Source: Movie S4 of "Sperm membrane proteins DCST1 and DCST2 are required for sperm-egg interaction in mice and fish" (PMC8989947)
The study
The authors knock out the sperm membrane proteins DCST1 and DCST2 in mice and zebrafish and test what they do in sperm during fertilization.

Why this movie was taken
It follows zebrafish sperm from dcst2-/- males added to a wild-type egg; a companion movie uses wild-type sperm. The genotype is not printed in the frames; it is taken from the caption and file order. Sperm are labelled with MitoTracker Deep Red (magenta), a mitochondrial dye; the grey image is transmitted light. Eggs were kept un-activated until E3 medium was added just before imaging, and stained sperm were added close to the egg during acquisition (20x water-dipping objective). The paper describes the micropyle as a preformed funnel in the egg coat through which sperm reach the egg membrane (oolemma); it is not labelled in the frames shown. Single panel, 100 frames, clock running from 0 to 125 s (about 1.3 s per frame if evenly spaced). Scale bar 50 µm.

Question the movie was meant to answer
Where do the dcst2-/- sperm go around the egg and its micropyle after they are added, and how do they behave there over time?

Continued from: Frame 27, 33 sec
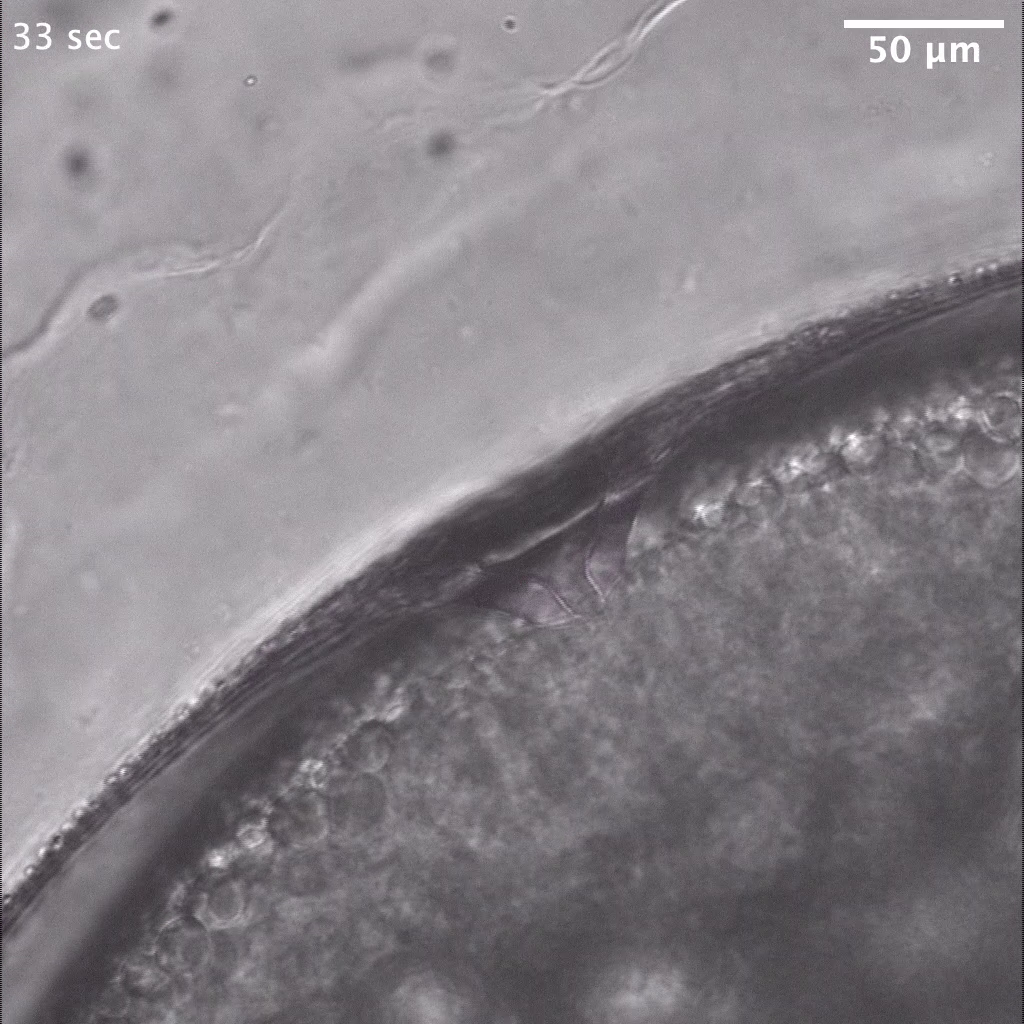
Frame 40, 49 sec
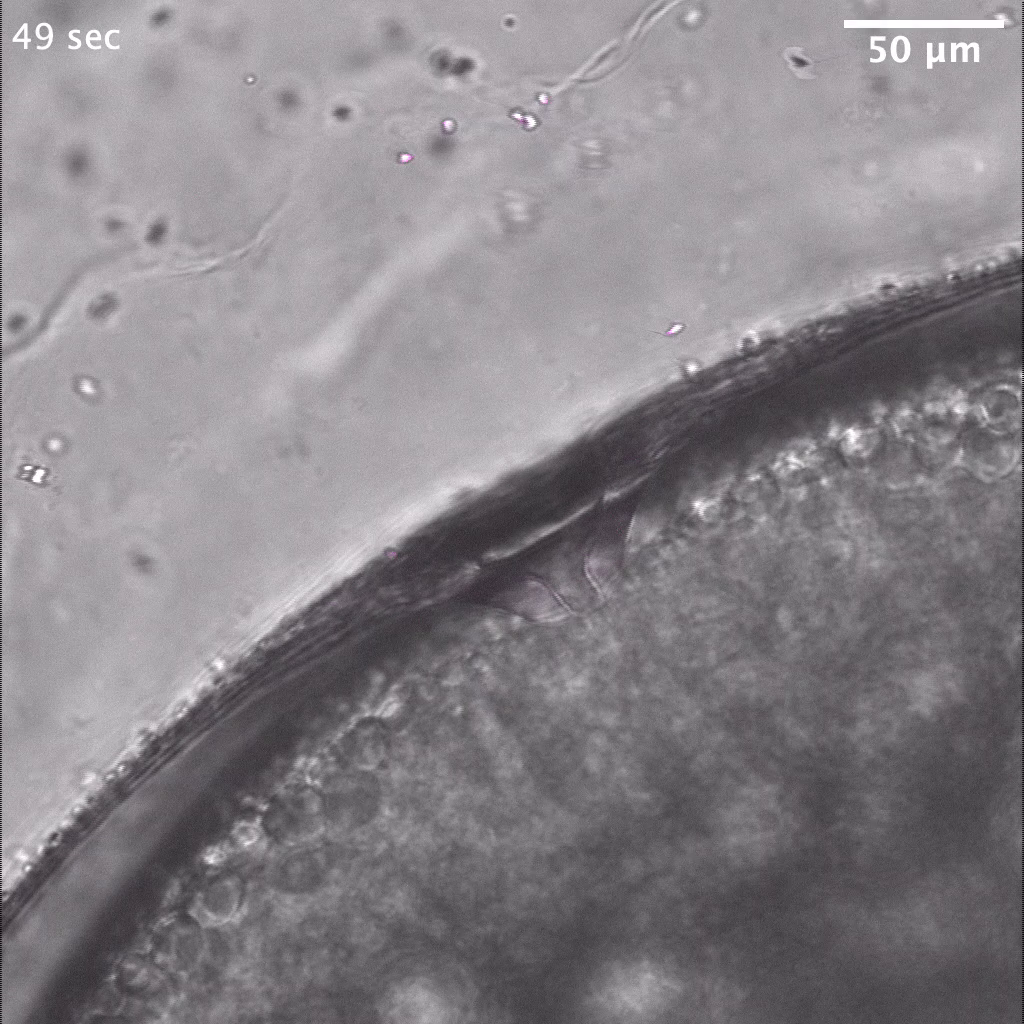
The dcst2-/- sperm have now reached the egg, so the test begins. A single dark body appears in the medium at about 40 seconds, several more by 44, and by 49 many compact bodies about 3 µm across, the size of a sperm head, are spread through the medium and along the outer chorion. Several carry clear MitoTracker signal, and one near the coat trails a thin process, probably its flagellum. Their positions change within a couple of seconds, which fits water-activated swimming, although flow from delivery could also carry them.

At least one labelled sperm lies against the chorion beside the funnel, but none is visible in the funnel or at the oolemma. This early scatter shows no clear gathering at the micropyle yet. Cortical vesicles persist and the funnel still meets the egg, so full activation is not evident.

Many arrivals look dark and unlabelled, probably out of focus, so the particle at 30 seconds may have been an early sperm after all.

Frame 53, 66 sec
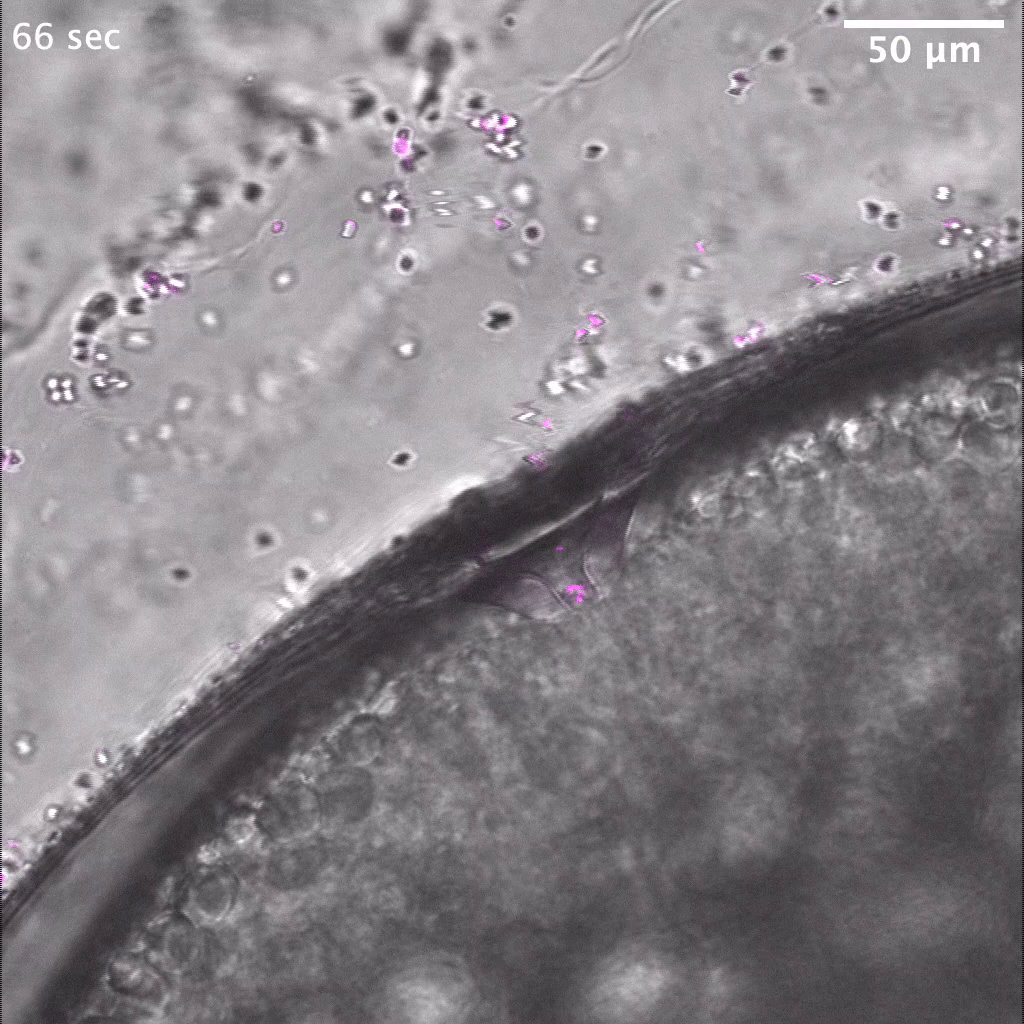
The dcst2-/- sperm can find and enter the micropyle. A single MitoTracker-positive body appears near the narrow end of the funnel at 53 seconds, only about 13 seconds after the first sperm came into view; two or three follow by 57 seconds, and from about 60 seconds they form an irregular cluster about 6 µm across, with separate labelled bodies passing through the funnel above it. The cluster is far brighter than the steady signal of the funnel walls, so it is not coat background. Reaching this point argues against DCST2 being essential for swimming or for locating the canal. The first bodies lie about 6 µm from the narrow end and the cluster about 9 µm from it at 66 seconds, close to the oolemma, but this view cannot show whether any sperm bind or fuse.

Outside, sperm numbers rise quickly, and from about 57 seconds many gather along the chorion above and beside the funnel, which could reflect guidance, surface trapping or delivery flow. Others clump along a strand far from the egg, so not all crowding is egg-directed. Cortical vesicles persist. The chorion does not lift; instead the egg surface creeps 1-3 µm toward it, the opposite of what chorion elevation would do, though slow drift of the egg or focus could cause this.

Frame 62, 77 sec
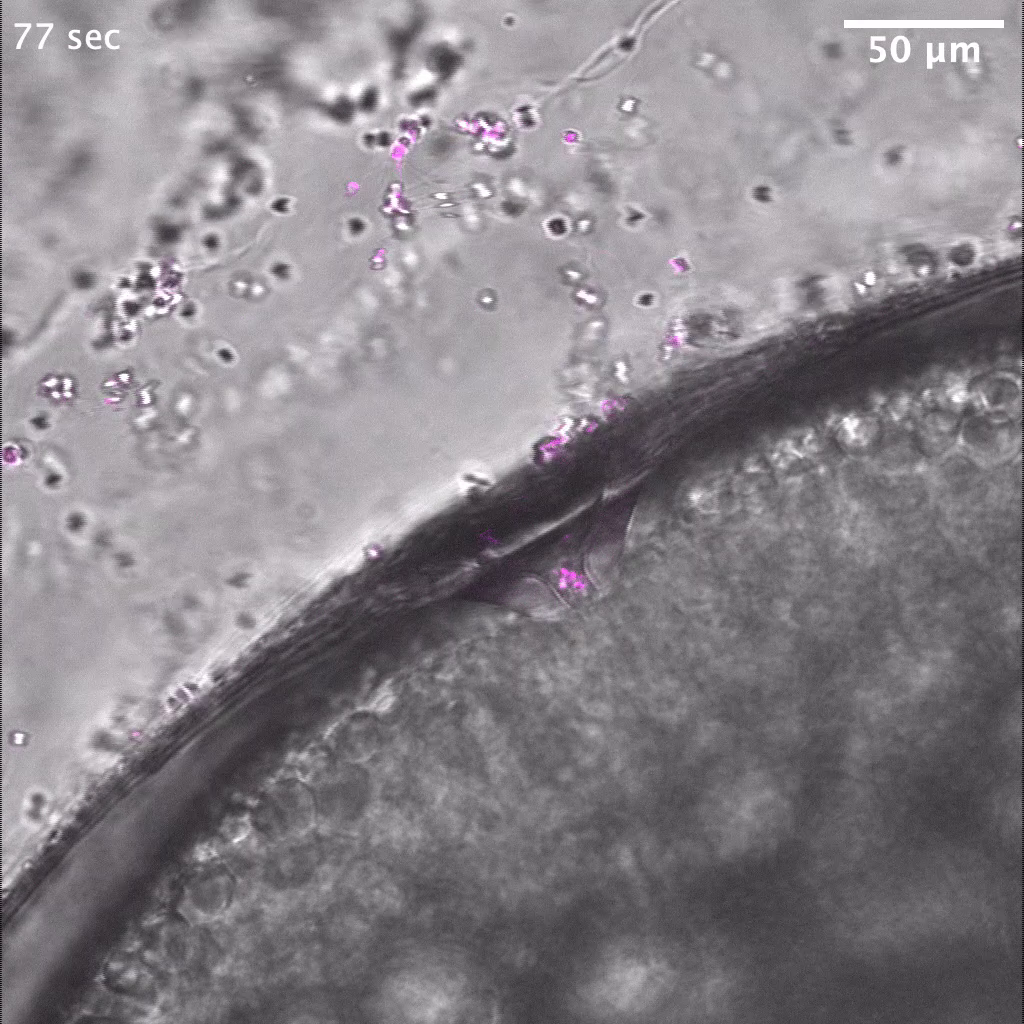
More dcst2-/- sperm are collecting inside the micropyle, but by the end of the interval the group is starting to leave the narrow end. The MitoTracker-positive cluster keeps its place until about 74 seconds while its labelled area grows by roughly half, from about 6 to 9 µm across, which fits later arrivals queuing behind earlier ones. Then, between about 75 and 77 seconds, its inner edge draws back by about 3 µm and its centre shifts outward to roughly 12 µm from the narrow end. The funnel walls stay in focus and move far less, so this is the sperm moving rather than the coat. In zebrafish the inner canal is only about 2.3 µm wide, enough for one sperm head [PMC8762341], so a queue there could form even without a fusion defect. No labelled sperm visibly passes into the egg, but this view cannot resolve binding or fusion.

Outside, labelled sperm also persist on the chorion above the funnel from about 68 seconds, while others come and go in the medium. This strengthens the case for local retention near the micropyle, by guidance or trapping, yet the clump on the distant strand grows too, so stickiness contributes. Cortical vesicles remain and the egg surface is still creeping toward the coat, with no sign of full activation.

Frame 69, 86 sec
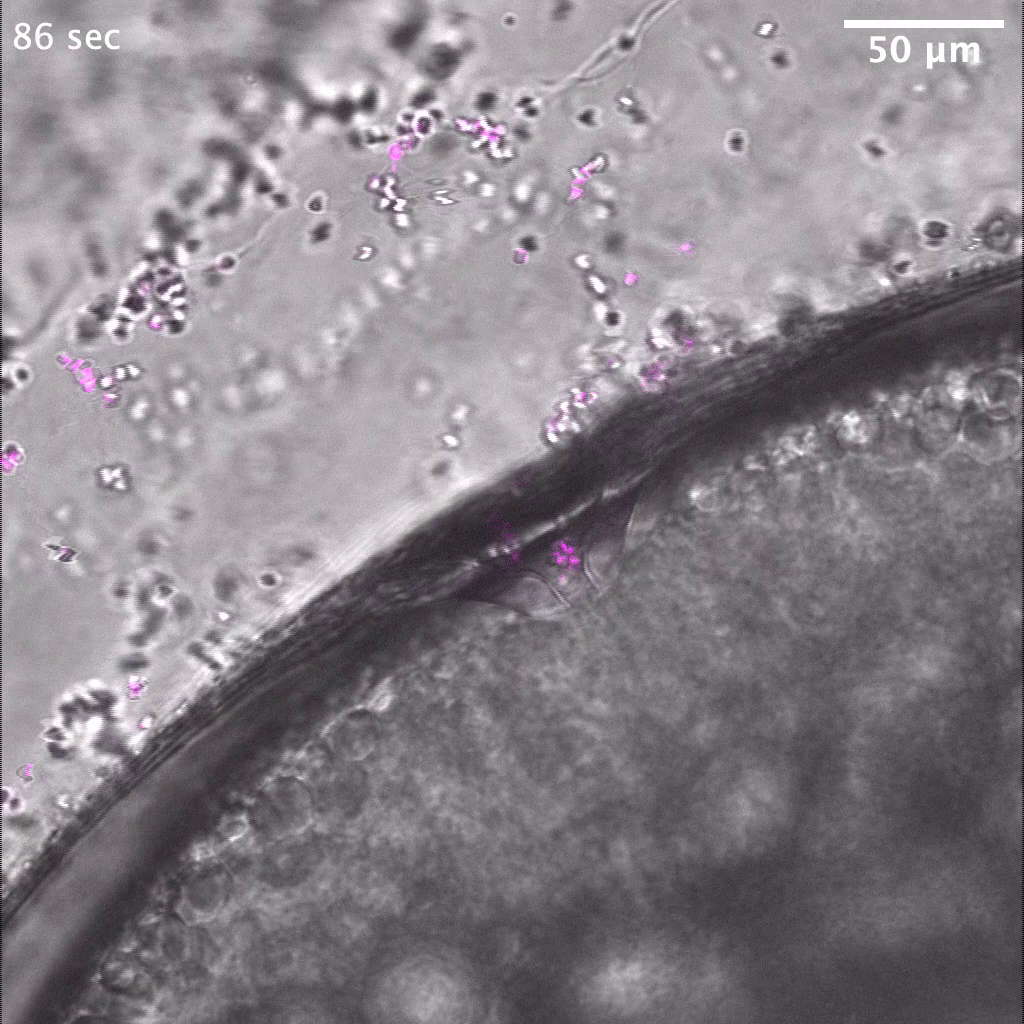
The dcst2-/- sperm remain inside the micropyle, but the MitoTracker-positive cluster gradually shifts outward. Over these nine seconds its bright centre moves roughly 7-8 µm away from the egg surface, leaving a small, weaker labelled spot nearer the narrow end. That could mean inner sperm are backing out or losing hold while others collect above them, which would fit weak retention at the oolemma. Individual sperm cannot be followed here, and a focus shift or dye fading could also contribute. A fainter labelled patch persists in the funnel's outer part, so more sperm are probably entering or waiting there.

Outside, sperm clump above the funnel, but another group builds from about 80 seconds against the chorion more than 100 µm away, and free clusters also gain labelled sperm. This weakens the earlier case for guidance specific to the micropyle: sperm stickiness or flow could explain much of the crowding. Cortical vesicles persist and the chorion has not lifted, so the egg still shows no full activation.

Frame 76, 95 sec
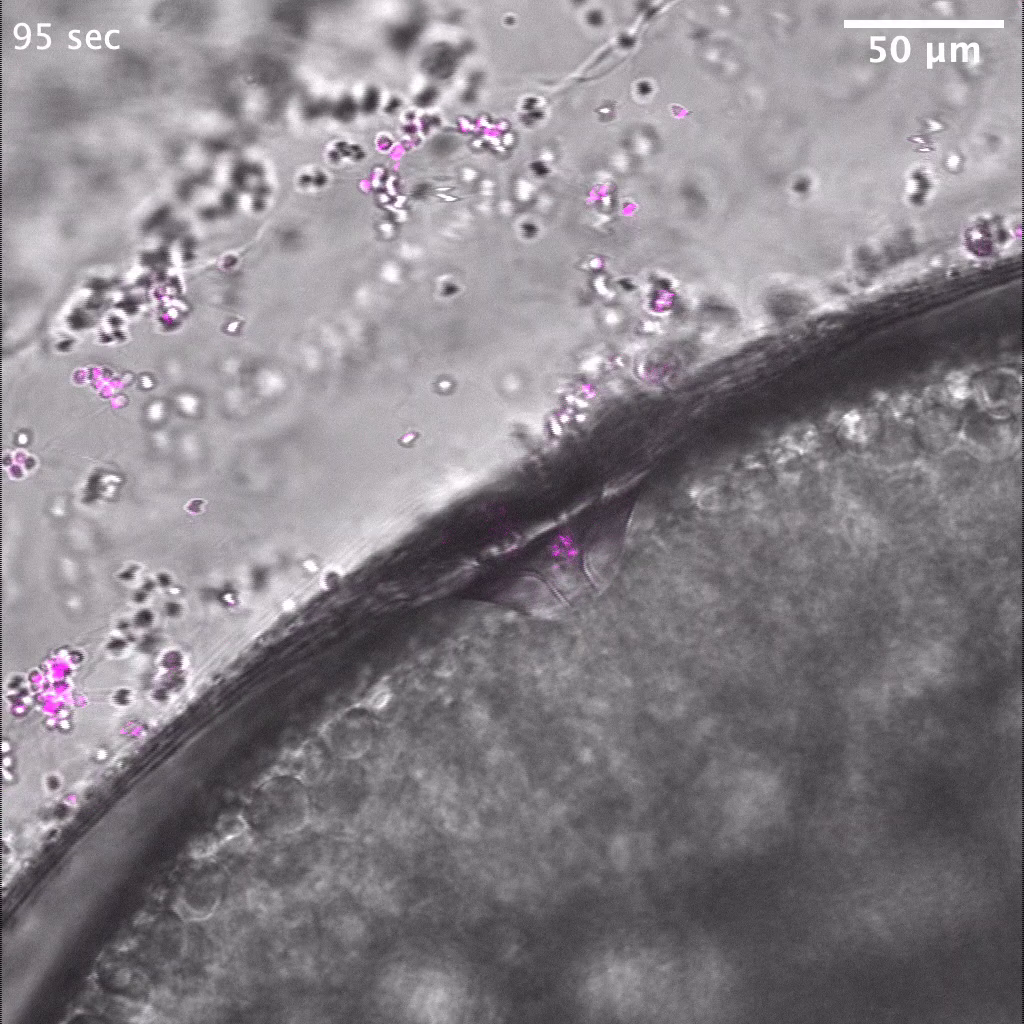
The dcst2-/- sperm remain in the micropyle, but these nine seconds take them no nearer the oolemma. The MitoTracker-positive cluster moves another 2-3 µm outward until about 92 seconds and then stops, roughly 20 µm from the narrow end, as a loose group of about four or five labelled spots. A small, weaker spot still trails it on the egg side, while nothing labelled is left at the narrow end itself. The cluster's summed signal falls by about a fifth and the signal in the outer funnel weakens, so a few sperm may have left or slipped out of focus. The inner sperm have therefore lost their place near the egg, though whether they failed to hold or were displaced is not shown.

Outside, single sperm still change place between frames along the coat, so many are probably still motile. The large clump near the distant stretch of chorion brightens sharply from about 91 seconds while drifting some 10 µm off the coat. Its bodies were already there, mostly dark, so it is probably entering the focal plane rather than recruiting sperm. Sperm above the funnel stay put, favouring local retention there. The cortical vesicles are unchanged and the egg has stopped creeping toward the coat, so it still shows no full activation.

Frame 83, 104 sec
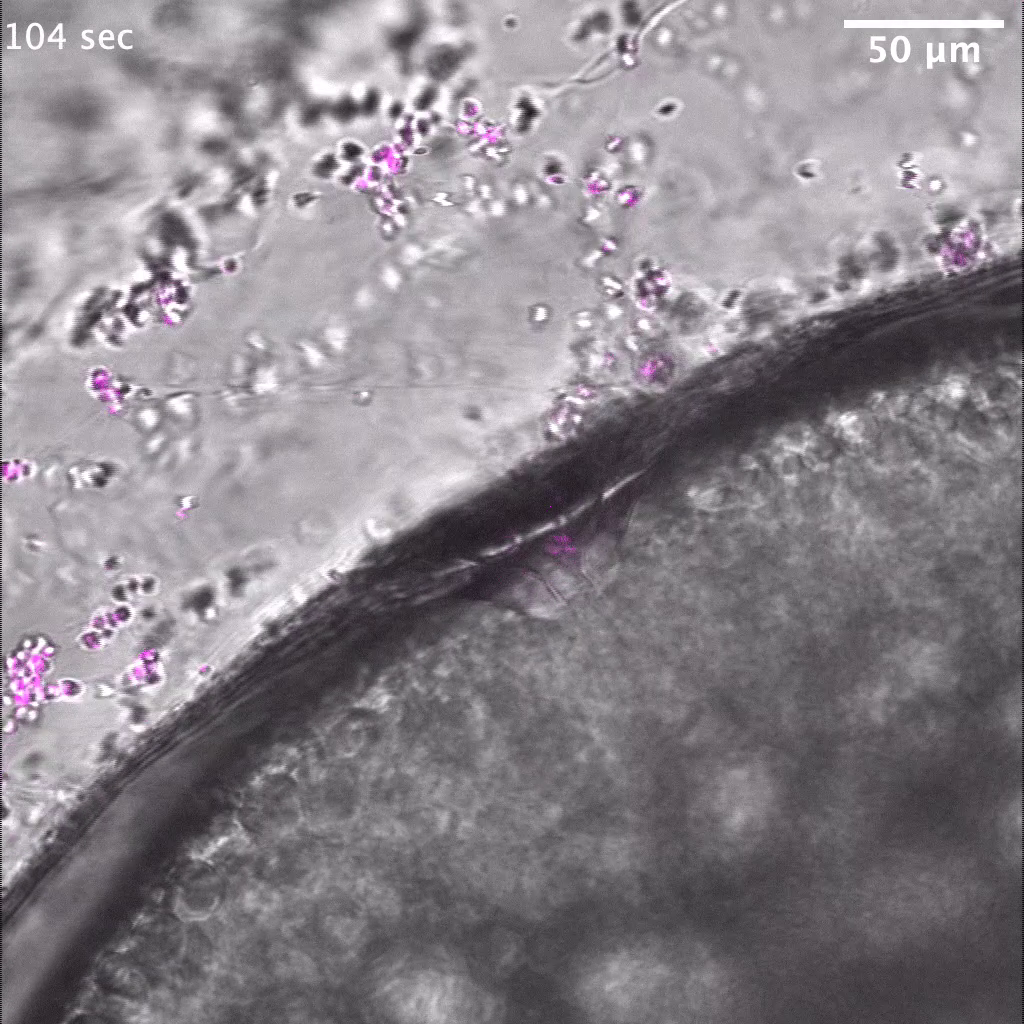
The dcst2-/- sperm still occupy the micropyle without visibly advancing to the oolemma. Their MitoTracker-positive cluster stays within about 2 µm of its earlier place, so the outward shift has not resumed. The cluster dims and its separate spots blur, but the funnel walls soften too, so focus could explain this without sperm leaving. The faint outer-funnel signal is no longer distinct, giving no sign of new sperm joining.

Outside, clumps keep their general arrangement above the funnel, while the distant one drifts another 8 µm or so. Some isolated sperm change place between frames, but one labelled sperm lingers within a few micrometres throughout. Zebrafish sperm swim only briefly after water activation, so it may be slowing, though this is a guess.

Many cortical vesicles lose their outlines by 104 seconds. Streaking in the medium from about 102 seconds suggests a jolt, but early alveolus release cannot be excluded. The chorion has not clearly lifted, so activation remains unproven.

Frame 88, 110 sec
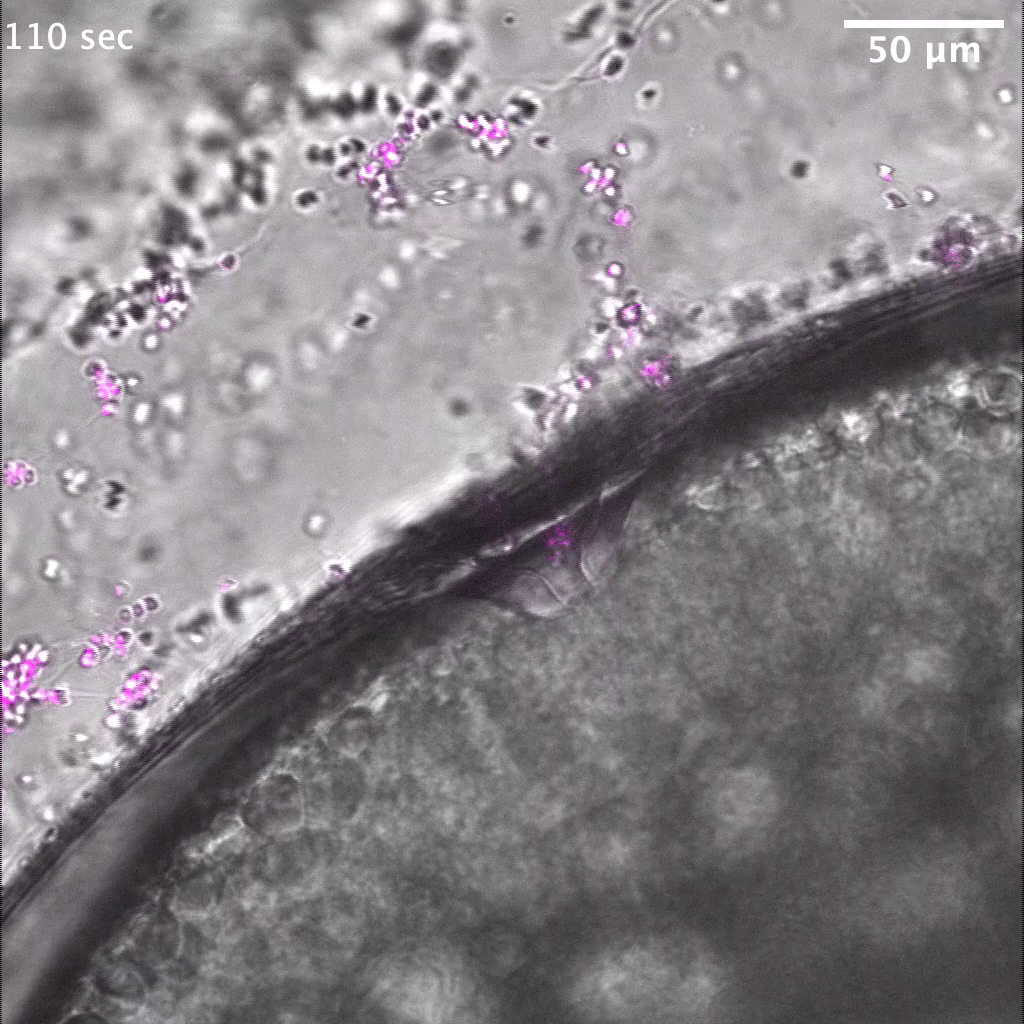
The dcst2-/- sperm are still in the micropyle but slip a little further from the oolemma. As the egg settles after the disturbance, their MitoTracker-positive cluster edges outward by another 2-3 µm, part of which is the coat itself shifting, and ends roughly 20-25 µm from the narrow end. It is dimmer than before 104 seconds even though the funnel folds have sharpened, while stuck sperm outside keep their brightness. General dye bleaching is therefore an unlikely cause; sperm leaving, or the cluster lying at a slightly different depth, fits better. Faint specks reappear in the outer funnel by 110 seconds, so a few sperm may still wait there, but they are too weak to show new entry.

The egg's cortical vesicles regain clear outlines from about 105 seconds, and the chorion has not lifted. The loss of contrast at 104 seconds was therefore most likely a jolt, not alveolus release.

Outside, clumped sperm stay on the coat above the funnel, joined by a loose column of sperm reaching into the medium. It holds its overall shape while its members shift slightly, suggesting sperm stuck to one another or to unseen material. Other isolated sperm still change place, so movement has not stopped generally.

